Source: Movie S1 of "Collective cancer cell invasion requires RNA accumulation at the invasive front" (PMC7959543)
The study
The authors embed multicellular spheroids of MDA-MB-231 human breast cancer cells in three-dimensional matrices, film how they behave under different culture conditions, and use this system to study where certain RNAs are found in cells and whether that matters for cell movement.

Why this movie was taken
It is part of the basic description of the spheroid system. One spheroid of parental, unlabelled MDA-MB-231 cells is embedded in Matrigel and kept in medium with regular serum (10% fetal bovine serum) throughout; a separate movie shows a spheroid switched to low serum. Imaging is bright-field in a single panel, with no fluorescent marker, so grey levels reflect only how the sample transmits and refracts light. Imaging started about 5 h after embedding. The printed clock is in hours:minutes and runs from 00:00 to 20:10 over 122 frames, which works out to about 10 min per frame. No scale bar is visible in the frames supplied and no scale is stated for this movie.

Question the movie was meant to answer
How do the spheroid as a whole, its outline and its cells behave over time in Matrigel with regular serum?

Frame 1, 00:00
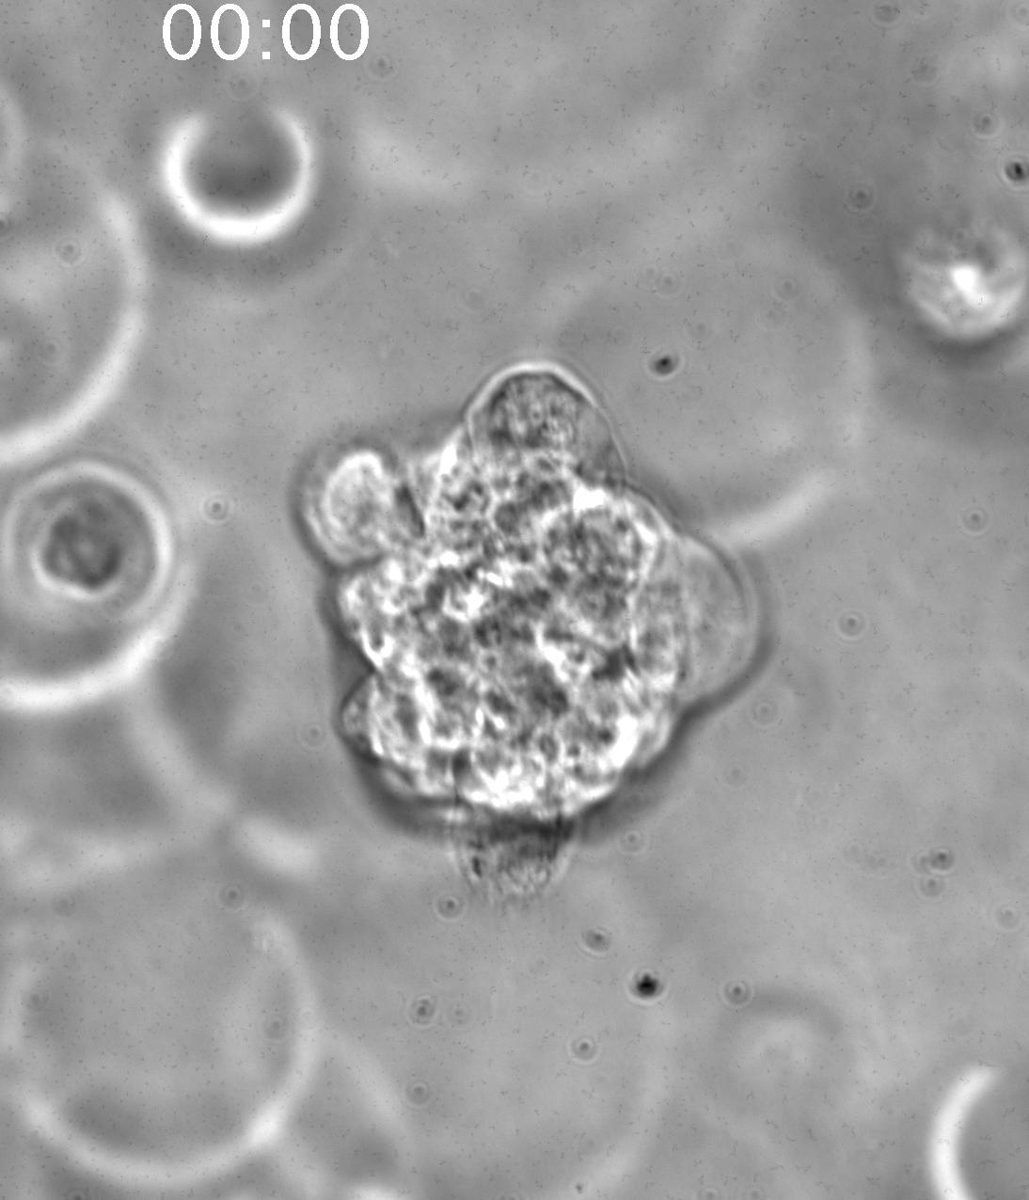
This is a cluster of MDA-MB-231 cells, a mesenchymal-like breast cancer line, held in Matrigel, a gel rich in laminin and collagen IV. In other work these cells silence the E-cadherin promoter by methylation (PMC2907333), yet collective invasion of MDA-MB-231 spheroids in Matrigel depends on E-cadherin (PMC10411857). Some cadherin adhesion may therefore operate here alongside integrins and matrix. Cells at the rim probably grip the gel through integrins, push out actin-driven protrusions and pull with actomyosin; to move outward they must squeeze through the matrix or digest it with proteases. Serum supplies growth factors and lipids such as LPA that support division and Rho-driven contractility; in this kind of spheroid, withdrawing it is what induces collective invasion (PMC10411857). The movie asks whether the spheroid stays together, grows, moves or releases invading cells when serum stays at its regular level.

About 5 h after embedding, the spheroid is cohesive but not compacted. Individual cells still bulge from the rim as smooth, rounded lobes, which suggests that cortical tension in each cell outweighs adhesion to its neighbours. The core scatters light strongly because cells overlap in depth, so their borders cannot be followed there. No elongated strand extends into the gel. One lobe has a frayed, streaked edge that could be early protrusive activity or a cell lying out of focus; a single frame cannot decide. The surrounding rings are probably other cells or clusters at different depths.

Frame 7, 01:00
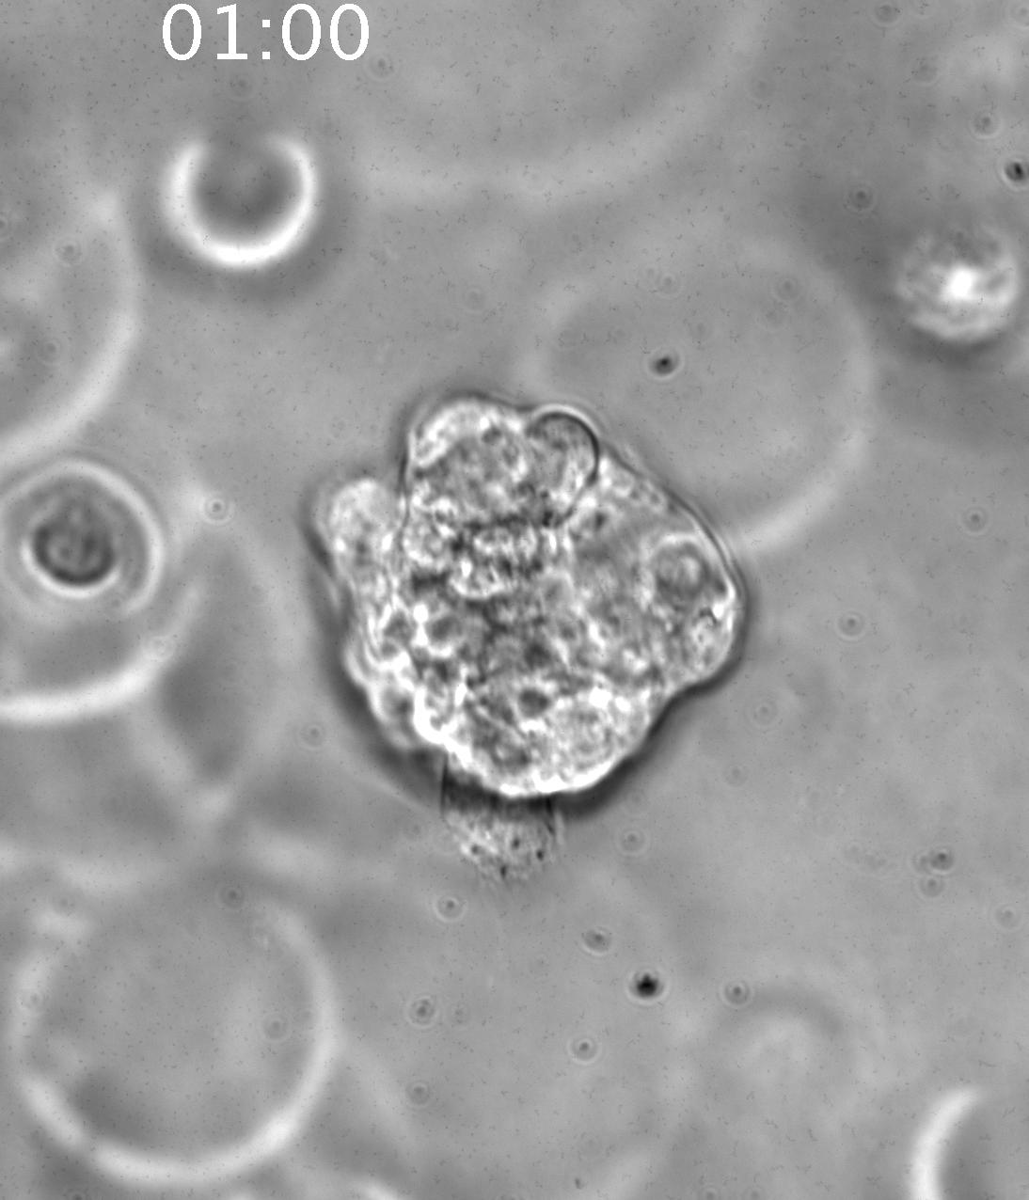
The spheroid is remodelling itself from within: rim cells shift and change shape within tens of minutes, yet none leaves for the gel. On one flank, a broad, smooth lobe almost free of granules fills with granular cytoplasm over the first half hour, and a round body, perhaps a nucleus or vacuole, then becomes visible in it. This resembles a large, pressure-driven bleb that the cell body flows into, with cortical actomyosin probably supplying the pressure. It lasts far longer than a classic bleb, so a cell rolling into focus is an alternative.

The upper lobe settles against the core, a small clear bulge appears on its shoulder, and the deep notch beside it closes by 01:00. The outline is becoming smoother on that side, probably as cells pull together and spread over one another. The streaked lower lobe looks smooth and rounded around 00:30, but its outer edge is ragged again by 00:50–01:00. It stays attached and does not lengthen, so its fine fringe may be short protrusions that come and go at the matrix contact, or an edge passing through focus.

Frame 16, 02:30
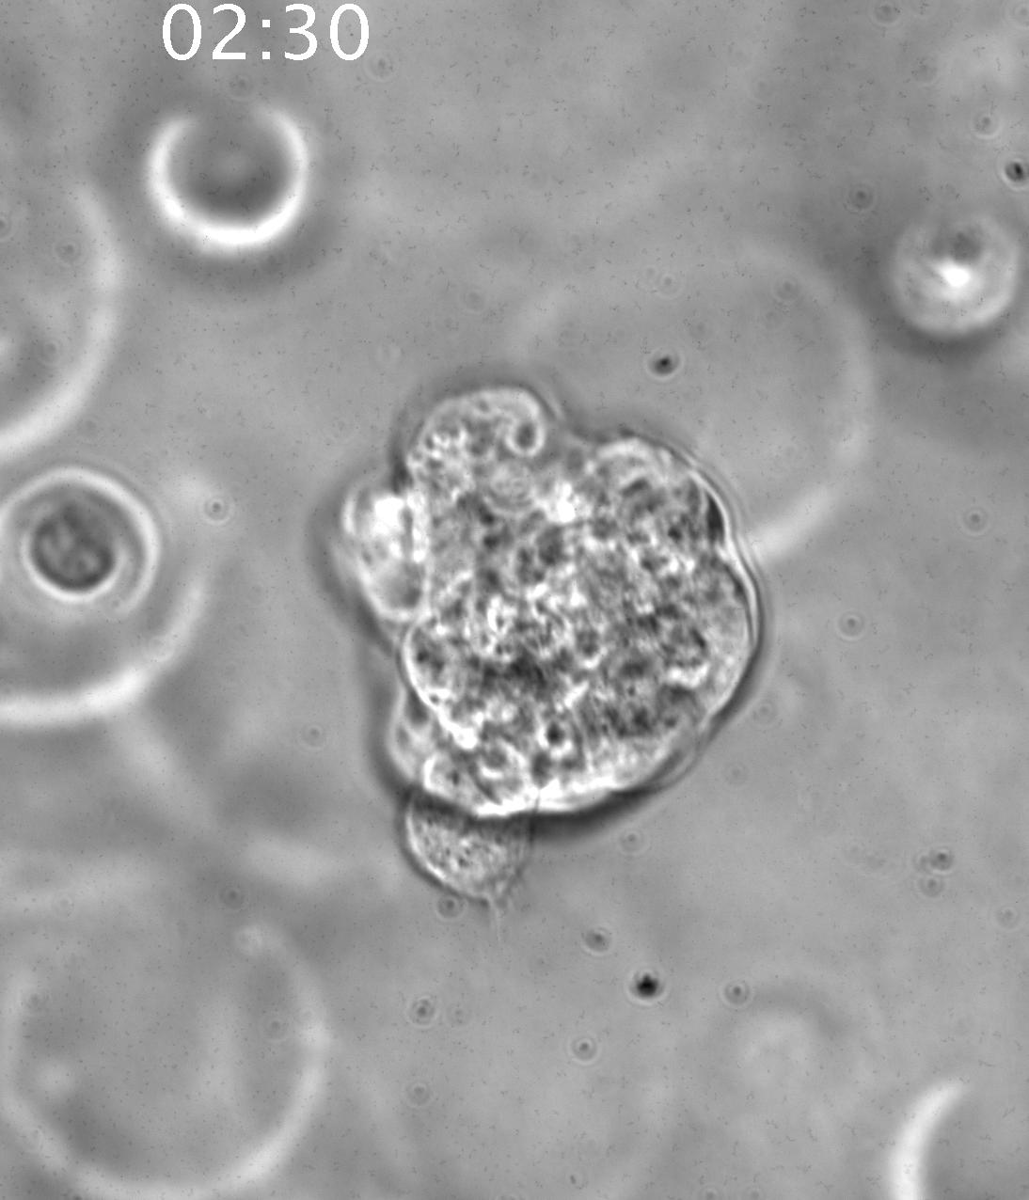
The spheroid repeats the swell-and-fill behaviour on the same flank. From about 01:30 to 02:00 the rim pushes out as a broad, smooth margin with few granules, and by 02:20 granular cytoplasm has packed up behind it. A second cycle in the same place favours a pressure-driven protrusion, probably powered by cortical actomyosin, over a cell simply rolling into focus, though a broad actin-rich lamella would look similar. The bulge persists and the dent below it fills, leaving that flank a continuous arc.

Elsewhere cells become more distinct: the small clear bulge on the upper lobe's shoulder shrinks away by 02:10, a cleft opens between that lobe and the main mass, and bright cells on the opposite flank round up. The smoothing I noted there was therefore temporary, which fits weak cell-cell adhesion.

The lower lobe becomes more protrusive. Fine hairs lead from its edge into the gel from about 01:20, and a thin process is clear at its tip from 02:00 and still present at 02:30. It may be probing or gripping matrix, or be a retraction fibre; the cell body stays attached.

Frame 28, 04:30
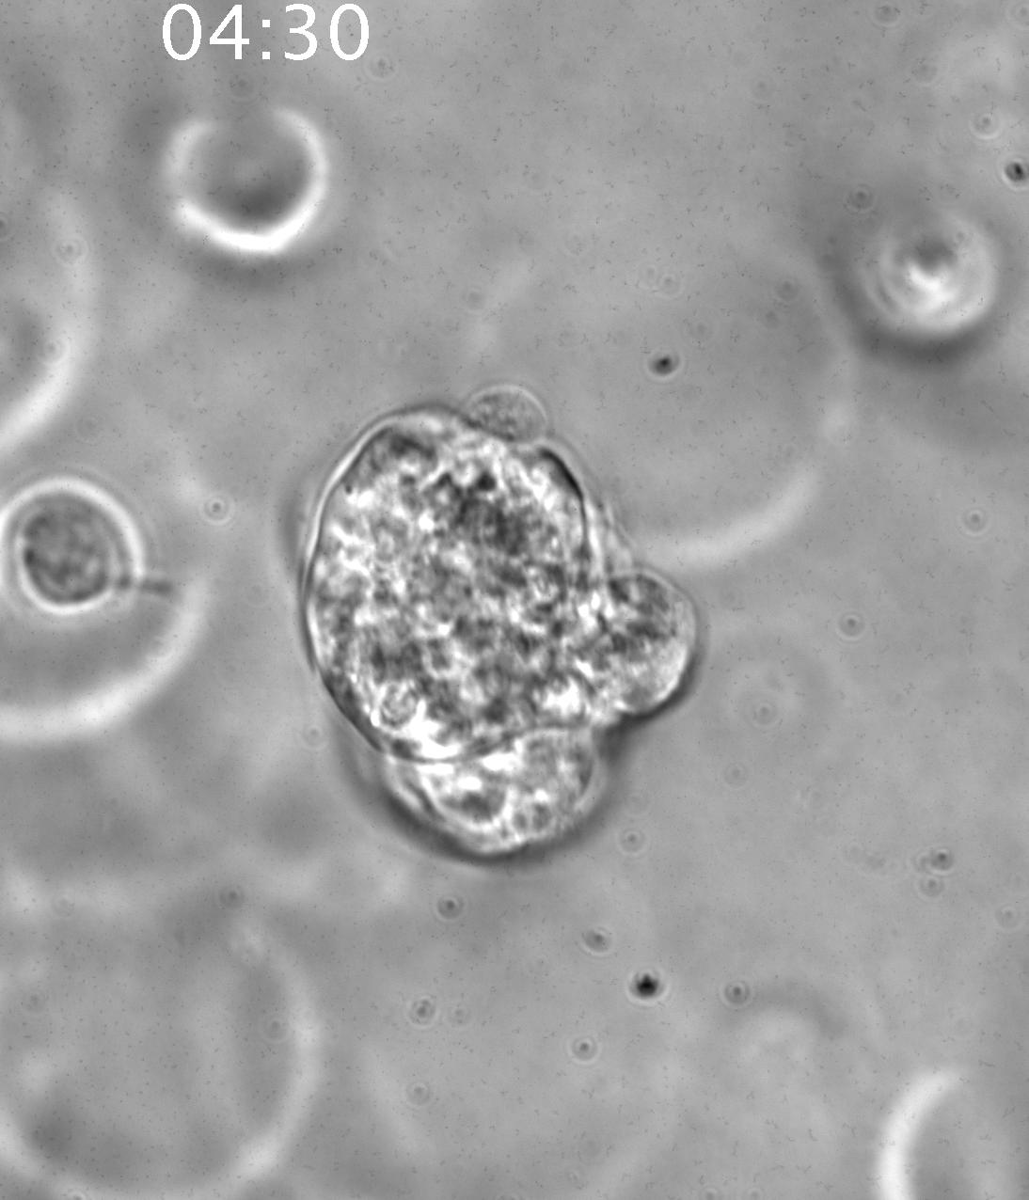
The spheroid reorganises as a whole, probably because its cells move past one another, although no single cell can be followed. The flank that kept swelling draws out to a blunt point by 03:10, then rounds off. By 04:10 a smooth margin has formed on the opposite flank, while the original one breaks into clefts and bulges out a rounded lobe by 04:30. In other work epithelial acini turn in Matrigel using coordinated actomyosin traction, which would carry such features around the rim. Here the bulges form and fade near where they arise rather than travelling steadily round the outline, so in-plane turning is unlikely to be the main cause; rolling through depth and independent crawling of loosely attached cells remain possible. Either would also explain my earlier swell-and-fill cycles, so the case for blebbing weakens.

The lower lobe merges into a broader mass of cells between 03:10 and 03:50, and its thin process is no longer clear by 04:30, so that contact did not lead to invasion. No cell has left.

Beside the spheroid, a separate rounded cell or small cluster has extended a thin process, visible from 03:50, probably to probe the matrix.

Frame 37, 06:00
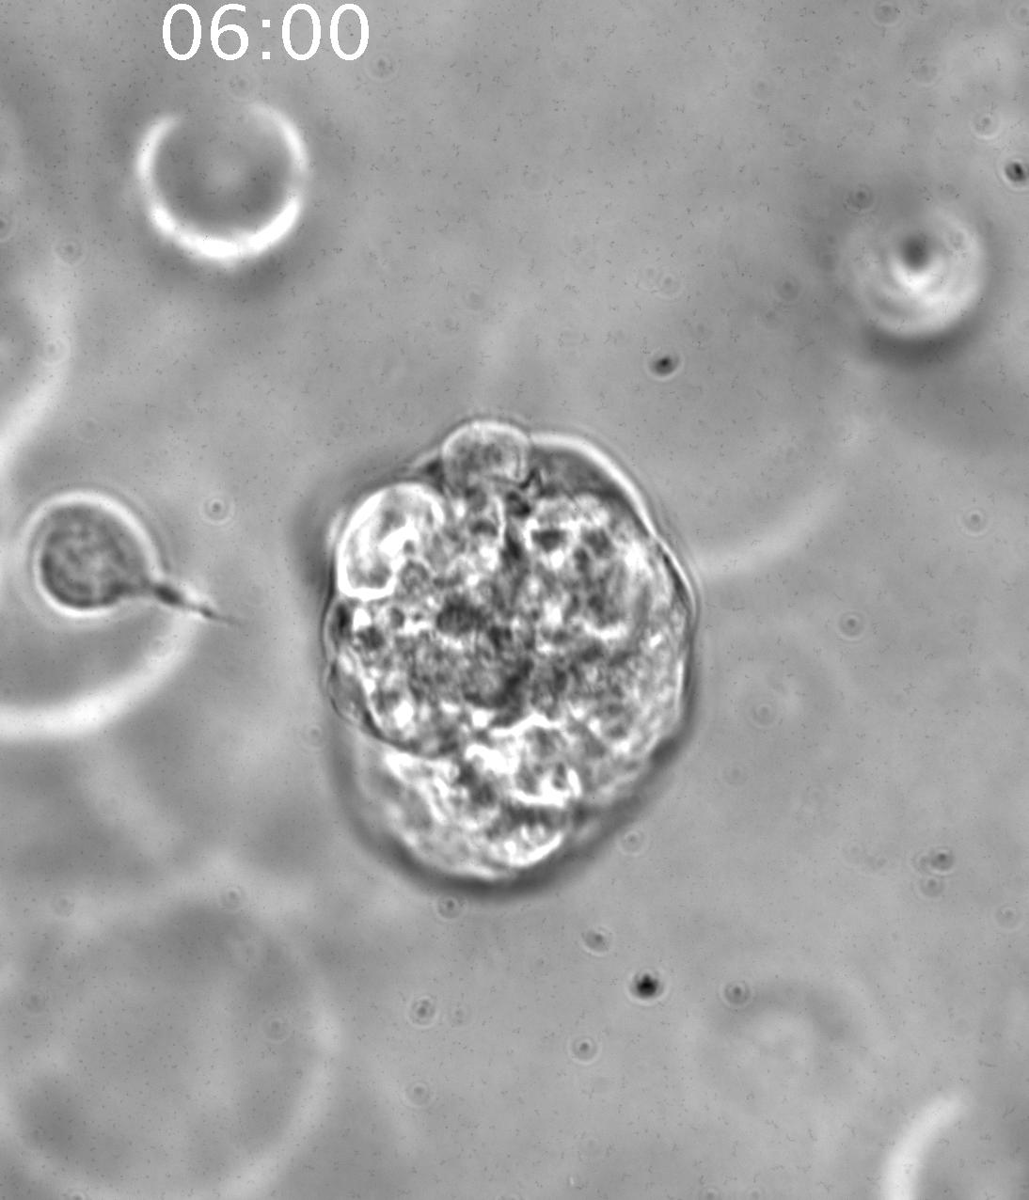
The spheroid takes its outlying lobes back into a more compact mass while its cells keep rearranging. The rounded lobe on one flank flattens by 05:00, becomes a wedge by 05:20 and is part of a nearly continuous contour by 06:00; the notch beside the lower lobe closes too. Cells are probably spreading over one another, with cortical contractility drawing the outline in.

This rounding is local: the formerly smooth opposite flank bulges by 05:40 and is scalloped at 06:00, with a clear, rounded compartment near it that could be a vacuole, a bleb or a rounded cell. Because the lower lobe stays in place while other lobes come and go, simple in-plane rotation explains this interval poorly; rotation through depth or independent crawling remains possible.

The separate neighbour lengthens its process into a tapered protrusion, and its body shifts the same way, toward the spheroid. That suggests traction on the matrix, though not necessarily attraction. No spheroid cell visibly escapes.

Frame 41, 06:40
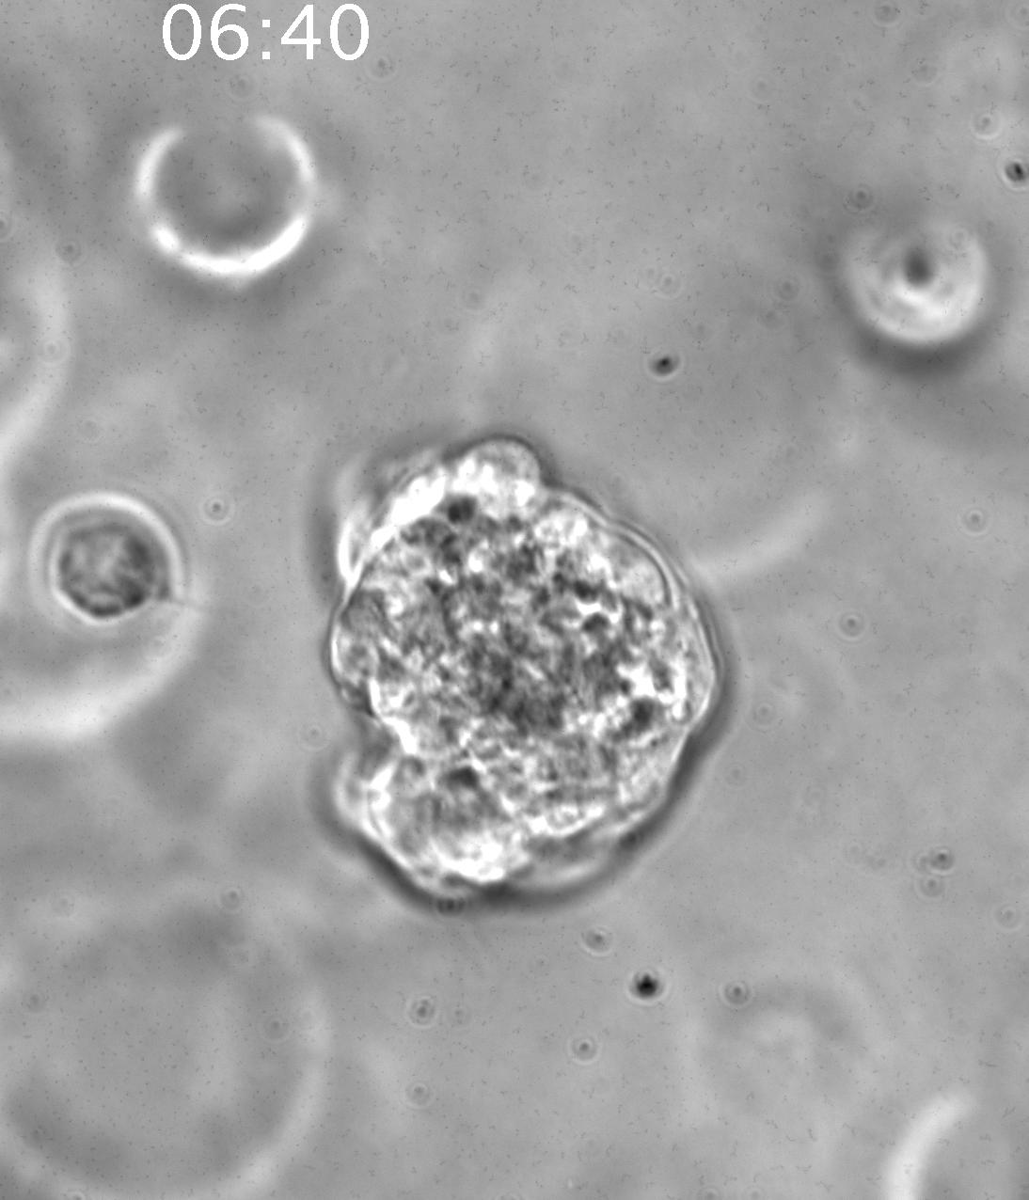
The spheroid's outline and cells keep reshuffling while the mass stays together. The clear compartment I noted at 06:00 is gone by 06:10, with granular cytoplasm in that region, so a stable vacuole is unlikely; a transient bleb or a cell changing depth fits better. Next to the upper lobe, a smooth margin also fills with granules by 06:20.

On the flank facing the separate neighbour, a clear, rounded bulge stands out at 06:30 and looks more granular and less distinct by 06:40. This faster swell-and-fill partly revives the blebbing explanation, probably driven by cortical contractility, though a thin lamella could look similar. Below it, the closed notch reopens and deepens as the lower lobe separates again, so the compaction was temporary, and the opposite flank swells outward.

The neighbour keeps a long process through 06:30 while its rounded body moves closer to the spheroid by about a fifth of its own diameter, as if it were pulling on an anchored process. The process looks thin and faint only at 06:40, when the body's halo also broadens, so it has probably tilted out of focus rather than been withdrawn. No spheroid cell escapes.

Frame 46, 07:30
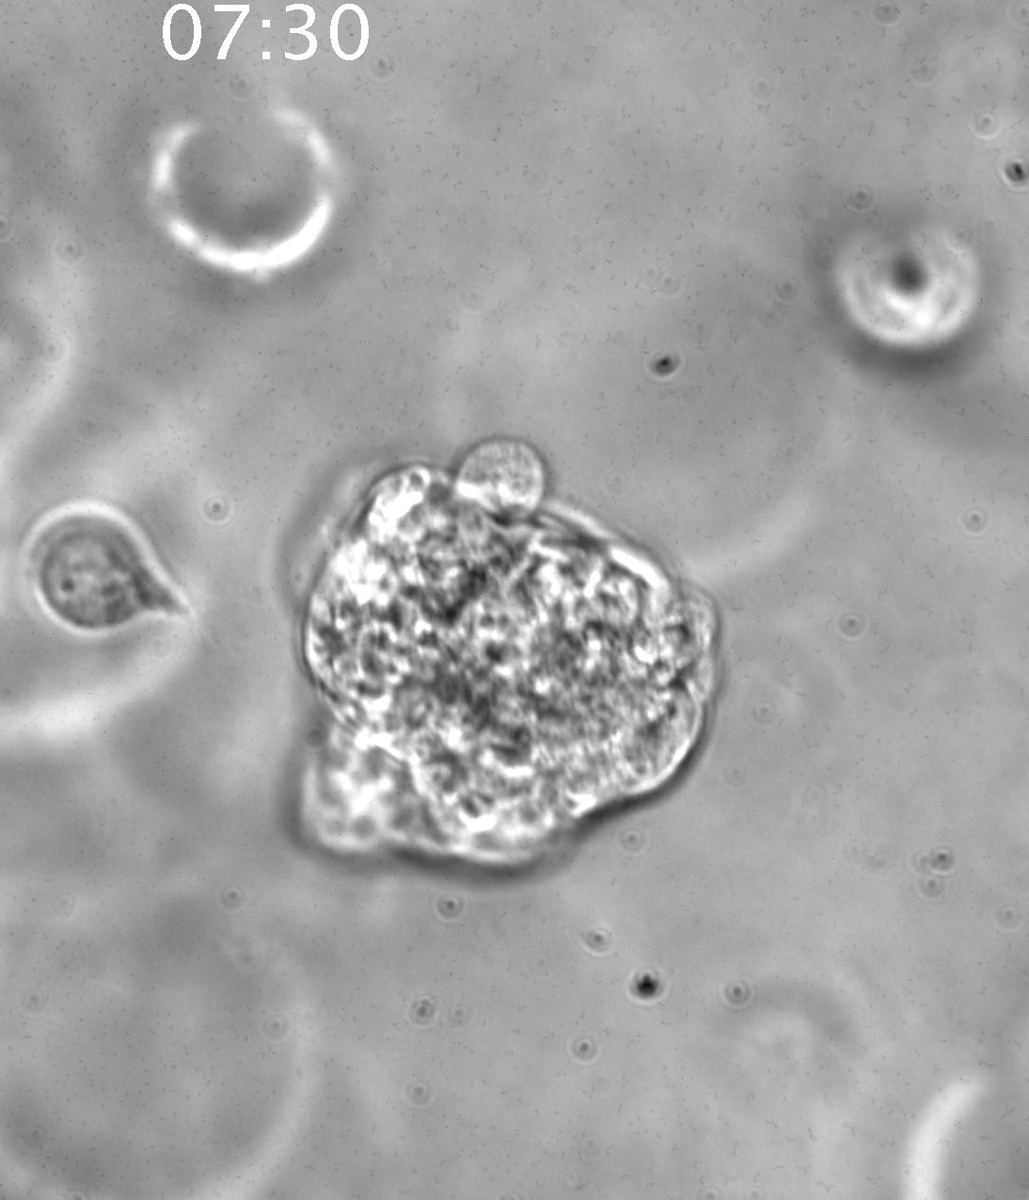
The spheroid keeps reshuffling without dispersing, and one rim cell, or a large part of one, is now bulging out. Beside the upper lobe, a low dome rises from about 06:50 and by 07:30 is a smooth, finely granular sphere joined to the mass by a narrower base. Weak adhesion and high cortical tension would favour this rounding. It could be a cell preparing to divide, a large bleb or a cell being extruded; no chromosome plate or detachment decides between them.

A dark cleft crosses the upper spheroid at 07:10 and is fading by 07:30, so the cells on either side probably separate briefly and then overlap again. The lower lobe changes from a broad mass to a smaller, blurred outgrowth, then widens again, suggesting cells are moving through depth.

The neighbour's process is sharp again by 06:50, which supports a change of focus rather than retraction at 06:40. The process then fills into a tapered cone, as if cytoplasm were flowing into it. The body steps back a little by 07:30 but stays closer to the spheroid than it was at 04:00, so most of its approach has held.

